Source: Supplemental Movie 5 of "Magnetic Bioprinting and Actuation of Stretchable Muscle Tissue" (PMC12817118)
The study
The authors load muscle precursor cells with iron oxide nanoparticles, use magnetic patterns to assemble them into wrench-shaped tissues without a scaffold, hold or stretch these between two needles, and test how the muscle matures.

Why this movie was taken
It is part of the calcium imaging of tissues made from myoblasts derived from human induced pluripotent stem cells. From the text, this is a day 0 tissue, collected after bioprinting and not stretched; which of the three cell lines was used is not stated. Cells are loaded with Fluo-4 AM (grey, brighter when calcium rises) and filmed on a spinning-disk microscope. Acetylcholine (ACh), a neurotransmitter that triggers contraction in skeletal muscle, is added to 1 mM about 1 min into imaging; a red label marks the treatment. Single panel. The printed clock runs from 0 to 180 s over 361 frames, about 0.5 s per frame. Scale bar 100 µm.

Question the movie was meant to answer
What does the calcium signal do in individual cells and across the tissue before and after ACh is added, and does the tissue move?

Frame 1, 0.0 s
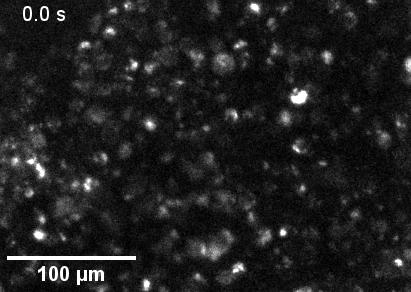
This tissue is a dense, scaffold-free assembly of human iPSC-derived myoblasts, packed together by magnetic forces on their iron oxide nanoparticles and filmed before any stretch culture. In mature skeletal muscle, ACh opens nicotinic receptors and the membrane depolarises. The voltage sensor Cav1.1 then triggers RyR1 to release calcium from the sarcoplasmic reticulum, troponin lets the sarcomeres contract, and SERCA pumps the calcium back. Myoblasts usually have only part of this chain, often fetal-type receptors and few or no organised sarcomeres. Adding ACh will therefore test whether these cells can already raise calcium, and whether that calcium moves anything.

At rest, the cells look immature and uncoordinated. Fluo-4 marks scattered rounded bodies, the larger ones about 10–17 µm across and so the size of single cells, with no long, aligned myotubes visible. Most cells are dim, consistent with low resting calcium, while a few are very bright. Those may hold high calcium, perhaps because they are stressed or dying after printing, but uneven dye loading would look the same in one frame. Some cells show a bright crescent beside a darker interior, probably dye in cytoplasm or organelles around a nucleus or vacuole. The smallest spots may be fragments or dye trapped in vesicles. The dark gaps need not be empty, since weakly loaded or out-of-focus cells could fill them.

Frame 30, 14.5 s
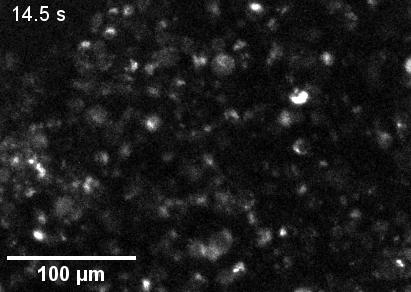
Most of the tissue is quiet in these first seconds before ACh, but one myoblast may be starting a calcium rise of its own. From about 13 s, a bright-cored cell left of centre brightens by some 15% in core and surrounding body alike, and by 14.5 s it looks wider and rounder while its neighbours hold steady or fade. A spontaneous rise would fill a cell with signal like this; in mouse muscle satellite cells, spontaneous calcium transients occur at rest and depend largely on the channel PIEZO1 (PMC9711862). One small step is not proof, and recovery in place would be the test. No wave passes to its neighbours.

The brightest cells, including the one with the intense crescent, stay bright throughout. That argues against their being caught mid-transient at the start, and fits sustained high calcium in stressed cells, or heavy or compartment-trapped dye.

Cells hold their places within about half a micrometre, with no twitch or shortening. Beside the large round cell in the upper centre, a bright body gathers into a compact V while that neighbour keeps its outline, so this cell is probably reshaping or turning locally. The rest of the field slowly dims, as bleaching would do.

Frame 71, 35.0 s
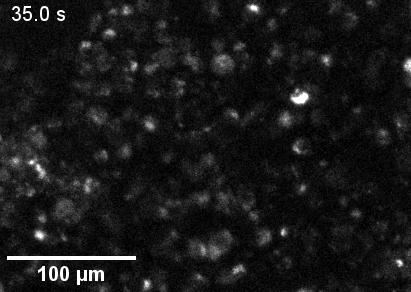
One myoblast completes a spontaneous calcium transient before any ACh: the bright-cored cell left of centre peaks near 15.5–16 s, about a quarter brighter, and is back to its starting level by about 20 s. Core and body rise and fall together in place while neighbours do not change, which fits a brief calcium release or entry better than drift. It stays private to that cell, with no wave. The crescent-bearing cell shows no such rise and fall, which further supports sustained calcium or trapped dye over a passing transient.

Beside the large round cell, the compact bright body loses its V shape from about 20 s and spreads into a dimmer, irregular chain. Falling calcium could dim a cell but would not reshape it. Because the large cell next to it keeps its outline, the change is probably local, such as a cell reshaping, blebbing or turning, rather than the whole tissue settling.

Signal also declines gently in most cells, as bleaching or dye loss would cause. The baseline is therefore mostly but not completely quiet, so a convincing ACh response should be a rise shared by many cells. No twitch or shortening appears.

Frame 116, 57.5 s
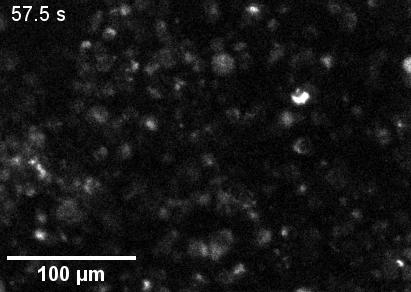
The myoblasts reach the end of the untreated period at rest: over these 22 s no cell clearly flashes and recovers, and no wave crosses the tissue. Spontaneous calcium release therefore appears rare, with one clear single-cell event so far, at least among cells loaded well enough to see. The crescent-bearing cell keeps its intense signal, so its brightness remains sustained rather than transient.

Most cells fade gradually, including the large round cell at lower left. Since the start, the typical signal across the field has fallen by about 30%, smoothly and almost everywhere, so bleaching or dye leakage is the likelier main cause; a shared slow fall in calcium cannot be separated from these. Some changes are structural instead: in one small round cell at left, paired bright bands turn and dim while its neighbours hold still, as if the cell or its contents were rotating.

The tissue itself barely moves, with cells holding position within about half a micrometre, so there is no twitch. Because the baseline drifts downward, a shared rise after ACh would stand out, but a small fall would not.

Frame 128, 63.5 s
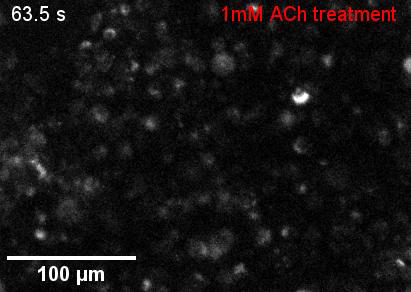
The myoblasts have just met ACh, whose label first appears in this frame, and none has yet answered with a calcium rise. In the last seconds before it, the cells stay as quiet as before, with no flash or wave. In this same frame all of them dim together by about 12–15%, including the large round cell at lower left and its neighbours, while the crescent-bearing cell stays brightest.

ACh would be expected to raise calcium, and a real fall would hardly strike healthy, stressed and dye-trapping cells equally within half a second. The cells lose light without losing fine detail and have not yet moved, so adding the liquid more likely shaded the light for a moment; a first small displacement out of the focal plane cannot be excluded. Cells keep their positions, so there is no contraction. It is too early to call the tissue unresponsive: ACh must still mix and diffuse between packed cells, probably over seconds.

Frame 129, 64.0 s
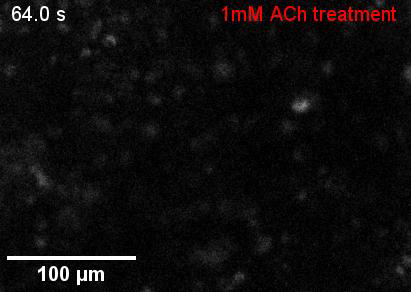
The whole tissue is pushed sideways and probably out of the focal plane as ACh is added, and no myoblast yet shows a calcium rise. In half a second, cells across the field, including the crescent-bearing cell, the large round cell to its upper left and cells at the lower edge, all shift about 6 µm in the same direction. They keep their spacing, whereas local contraction would draw neighbours together. A pull from contracting tissue outside the view cannot be excluded, but a mechanical push from the added liquid fits better.

Nearly all cells dim further, and the crescent-bearing cell becomes a faint, diffuse patch. Its loss of shape points to defocus, since falling calcium alone would leave the crescent sharp but dimmer. A few spots near the edges strengthen, probably because another layer is entering the section. This sudden shift favours the displacement explanation raised earlier over shading alone. A modest ACh response could be hidden until focus recovers.

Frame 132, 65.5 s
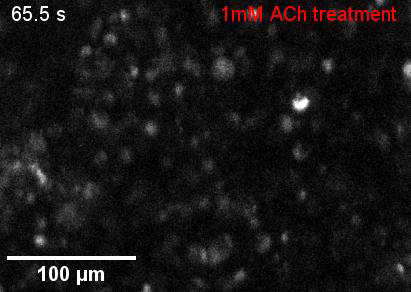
The myoblasts come back into view as the tissue recoils from the ACh addition, so this field-wide brightening is probably not yet a calcium response. Over the first second, the cells move together about 7 µm further, to nearly 13 µm from where they started, and nearly vanish. Within the next half second they spring back about 8–9 µm, and almost all brighten at once.

The crescent-bearing cell and the ring-like cell below it begin to regain their rims around darker interiors, though fine detail is still softer than before the push. A calcium rise could brighten them, but would not by itself restore that shape. A small cell near the left edge, visible during the displacement, fades as the others return, as expected if a different layer had briefly entered the section. Spacing between cells is kept, favouring a push by the added fluid over local contraction, though a pull from outside the view remains possible.

A modest ACh-driven rise could still be superimposed; brightness that continues to climb or outlasts the recovery would be better evidence.

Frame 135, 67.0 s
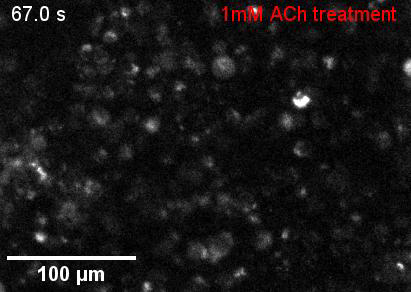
The tissue finishes its recoil and settles, and about 3.5 s after the ACh label appeared the myoblasts still show no clear calcium response. Nearly all the movement comes in the first half second, when cells across the field shift together by about 2 µm and then hold position, coming to rest about 2 µm from where they lay before ACh. A quick, slightly incomplete return followed by rest fits a soft tissue relaxing after the added fluid pushed it. Neighbours keep their spacing, so there is no sign of local contraction.

Fine structure sharpens at the same time: the crescent-bearing cell regains detail around its dark interior, and the bright streak in the left-hand cluster resolves into separate spots. Restored focus explains this better than calcium: typical brightness returns only to its level just before the push and does not keep climbing once movement stops. The paired large cells at the lower centre become clearer, but their outlines sharpen too, so a small rise there cannot be separated from refocusing. With the tissue now steadier, a delayed response should be easier to recognise.

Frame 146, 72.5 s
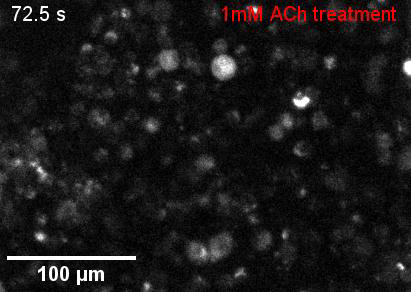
The myoblasts now give their first convincing shared calcium response, starting about 5–7 s after the ACh label appeared. The bright-cored cell left of centre peaks early, near 69 s, but it had fired before ACh, so its timing may be chance. The large round cell in the upper centre then climbs from about 70 s and doubles its signal, a dim cell to its left follows from 71 s, and others emerge below the crescent-bearing cell and near the right edge, while the lower-centre pair strengthens. The tissue holds its position, so refocusing no longer explains the rise.

Responders are scattered, but most lie in the centre and toward the right edge, while the left part of the field is still largely quiet. That order suggests ACh arriving from one side, since the push moved every cell at once; differing receptors or calcium stores would add scatter. ACh probably opens nicotinic receptors, leading to calcium entry or store release; muscarinic signalling, or mechanically gated entry after the push, remains possible. Each rise takes seconds, much slower than a mature twitch transient. The crescent-bearing cell and left-hand cluster barely change, consistent with unresponsive cells or trapped dye. No responding cell visibly shortens or pulls its neighbours.

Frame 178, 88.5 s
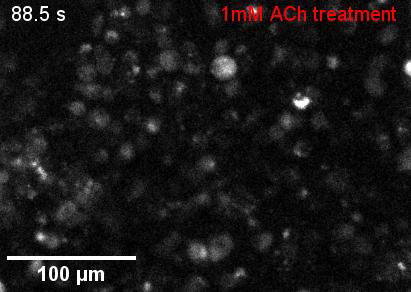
Individual myoblasts are now running calcium responses of different lengths, and about a quarter of the bright bodies in view have responded. The cell just left of the large round cell peaks near 75 s, loses most of its rise by about 80 s and then settles somewhat above its starting level. Its outline holds, so this is a real calcium fall, not a focus change. The large neighbour recovers more slowly, losing about half its rise by 88.5 s. The pair below the crescent-bearing cell and the group near the right edge also fade, while new responders emerge: a dim cell just below the large round cell from 75 s, cells at upper left, and one beside the bright spot at lower left from about 78 s.

The left third of the field responds about 6 s later than the right third, which fits ACh spreading across the tissue, with no sharp front passing from cell to cell. Human muscle receptors desensitise in under a second in 1 mM ACh (PMC6767687), so rises lasting ten seconds or more probably rely on stores, voltage-gated or other entry, and end as SERCA and plasma-membrane pumps clear calcium. Cells keep their spacing, so calcium rises without visible contraction, consistent with immature contractile machinery.

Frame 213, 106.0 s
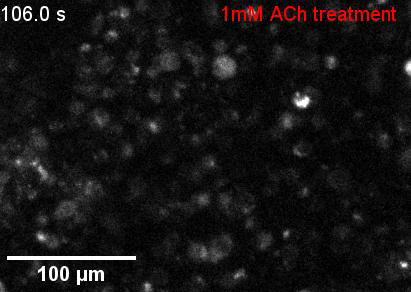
The ACh response is winding down: most responding myoblasts lose Fluo-4 signal over these 17 s, and no second wave of firing appears. The last responders are still climbing at first, the cell beside the bright spot at lower left reaching its peak near 93 s and a late one at upper left near 90 s, before both decline. The bright-cored cell left of centre adds another small rise near 92 s, about 15%, possibly a further spontaneous event. The left cell of the lower-centre pair falls mainly by about 94.5 s while its partner dims less, and the large round cell has lost most of its rise by 106 s. Recovery still seems to run cell by cell. With ACh presumably still present, this fits receptors staying desensitised while SERCA and membrane pumps clear calcium; slower cells may have weaker clearance or lasting entry.

Not all the fading is calcium. One cell near the centre shrinks to a compact spot and the crescent-bearing cell shows a different profile, suggesting local reshaping or slow drift through the optical section, and bleaching may contribute. Neighbours keep their spacing, with no twitch or sustained shortening.

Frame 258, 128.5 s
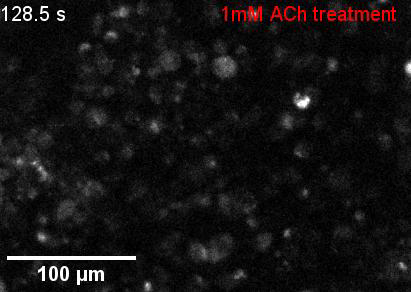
The ACh response has mostly subsided, and the myoblasts settle toward a quiet state with no clear new transient or second round of firing. The late responder beside the bright spot at lower left completes its recovery, fading over about 10 s until it is barely visible by 117 s, while the bright spot persists. That local loss fits calcium clearance by SERCA and membrane pumps. The lack of renewed firing, with ACh presumably still present, is consistent with desensitised receptors; depleted stores could have the same effect.

The large round cell in the upper centre is back near the level it held just before its rise, though it still looks bright because its neighbours have faded meanwhile. The cell to its left stays about a third above its own starting level despite that fading, so its calcium may remain raised. Elsewhere, slow changes look structural: two small upper-left cells become cap-like, and a round cell above the left-hand streak gives way to a dimmer cluster of separate bodies, probably from local rearrangement or drift through the optical section. Bleaching may add to the general dimming. Neighbours keep their spacing, so there is still no visible contraction.

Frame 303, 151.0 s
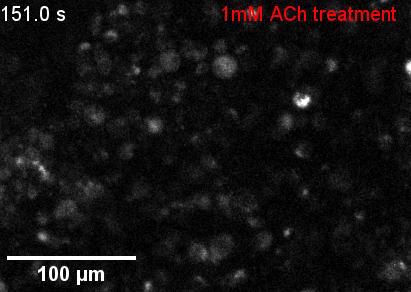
Most myoblasts stay quiet, but two show late rises in Fluo-4 signal. The bright-cored cell left of centre brightens and fills out mainly between 147 and 151 s, almost 90 s after the ACh label appeared. It did the same near 16 s, before any ACh, and again near 69 and 92 s, so this is probably another spontaneous release or entry event rather than a delayed ACh response. Its neighbours keep their brightness and no wave spreads from it.

At lower right, a broad, grainy cell body brightens around a compact bright spot from about 130 s and roughly doubles to a peak near 142 s; it then dims in part, and at 151 s it is still raised. The body stays in place and the tissue around it is steady, so a slow calcium rise in this cell is more likely than drift, though drift may contribute to its grain. Its start more than a minute after ACh leaves the trigger open. The large round cell in the upper centre now changes little, and cells keep their spacing, so there is still no visible contraction.

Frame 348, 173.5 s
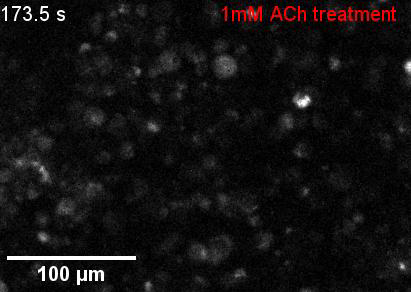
The calcium event in the bright-cored cell left of centre now ends, and the myoblasts return to near-quiet. Its rounded body fades mainly between 151 and about 160 s, leaving the small bright core seen before the rise. The up-and-down course, roughly 10 s long like its earlier one before ACh, strengthens the case for a repeating, self-generated calcium transient, probably ended by SERCA and membrane pumps.

At lower right, the grainy cell body crests weakly again near 153 s, declines from about 156 s and is gone by 173 s while its compact spot persists, completing some 40 s of elevation. With the surrounding tissue steady, falling calcium is the better reading, though drift may help; the spot may be trapped dye or a separate fragment. A small cell in the arc above the lower-centre pair also brightens briefly, peaking near 162 s and recovering by about 170 s, probably a further single-cell event. The lower-centre pair dims and looks more rim-like, so structure is still shifting. No wave spreads, and neighbours keep their spacing, so there is still no visible contraction.

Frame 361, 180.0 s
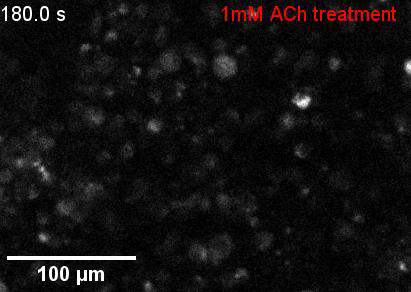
The myoblasts end the recording close to quiet, with ACh presumably still present and no wave, which fits desensitised receptors or partly depleted stores. The bright-cored cell left of centre brightens and fills out again from about 177 s, but only modestly. Given its earlier transients, both before and after ACh, this may be the start of another, but several neighbours also change outline, so local movement could contribute.

Overall, the clearest ACh response was a staggered set of single-cell rises several seconds after addition, earliest toward the right edge and centre and mostly fading within tens of seconds. The only large movement was the whole-tissue push and recoil at addition. Some cells can therefore probably raise calcium, but without visible coordination or contraction, consistent with immature excitation–contraction coupling and sarcomeres; without a vehicle control, a response to the fluid push remains possible.

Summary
This day 0 tissue is a packed assembly of myoblasts. In mature muscle, ACh depolarises the membrane, RyR1 releases stored calcium, sarcomeres shorten and SERCA restores rest; here only the calcium part could be seen.

Before ACh the field was mostly quiet and faded by about 30%, probably largely by bleaching, but one bright-cored cell left of centre gave a brief transient near 16 s. When the ACh label appeared (63.5 s), all cells dimmed without blurring, probably because the liquid briefly cut the light. The tissue then shifted together by about 13 µm, nearly vanished, and recoiled by 67.0 s to within about 2 µm of its start, with neighbour spacing kept.

From about 69–70 s, cells brightened individually, first toward the right edge and centre, then at left. One cell left of the large round cell peaked near 75 s and lost most of its rise by 80 s; the last peaked near 93 s. Most responses had subsided by 128.5 s, as expected from calcium clearance with desensitised receptors. A few single cells rose again between 130 and 173 s. By 180.0 s the tissue was nearly quiet.

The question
The movie answers partly. Before ACh, one cell showed a clear transient (about 13–20 s) and most showed none. After it, about a quarter of the visible bodies rose one by one from about 69–70 s, with responses lasting from about 10 s to tens of seconds; the 72.5 and 88.5 s frames show this best. There was no synchronous rise or sharp cell-to-cell wave, but onsets were ordered: the left third of the field lagged the right third by about 6 s. The brightening between 64.0 and 67.0 s was mostly refocusing.

The tissue did move, but as a whole, at addition (64.0–67.0 s). No local shortening was visible, though a pull from outside the view cannot be excluded. Without a vehicle control, ACh cannot be separated from the fluid push, and defocus may hide earlier responses.

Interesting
First, one bright-cored cell left of centre fired near 16 s, before ACh, and again near 69, 92 and 151 s. I am fairly sure of the first and last events, less of the small one at 92 s. It looks self-generated; in mouse muscle satellite cells, spontaneous transients depend largely on PIEZO1 (PMC9711862). Longer untreated recordings, with PIEZO1 or store blockers, would test it.

Second, onsets spread across the field within about 10 s. ACh arriving from one side would do this, whereas the push struck all cells at once. My confidence in the order is moderate, since onsets scatter. Recording with a dye in the ACh solution, and a vehicle control, would separate the two.

Third, recovery differs between cells. The large round cell returned to its pre-ACh level by about 120–130 s, while the cell to its left stayed above its own at 128.5 and 180.0 s although the field had faded. Lasting entry or weak clearance could explain this, or a change in the layer in focus; my confidence is moderate. Volumetric ratiometric imaging, with nicotinic or SERCA blockers, would test it.

Fourth, the crescent-bearing cell stayed the brightest for most of the movie, around a dark interior, and never clearly responded. It could be stressed, hold trapped dye, or contain light-absorbing nanoparticle clusters. I am sure of the pattern, not the cause. Viability, nuclear and iron staining of the same cells could distinguish these.

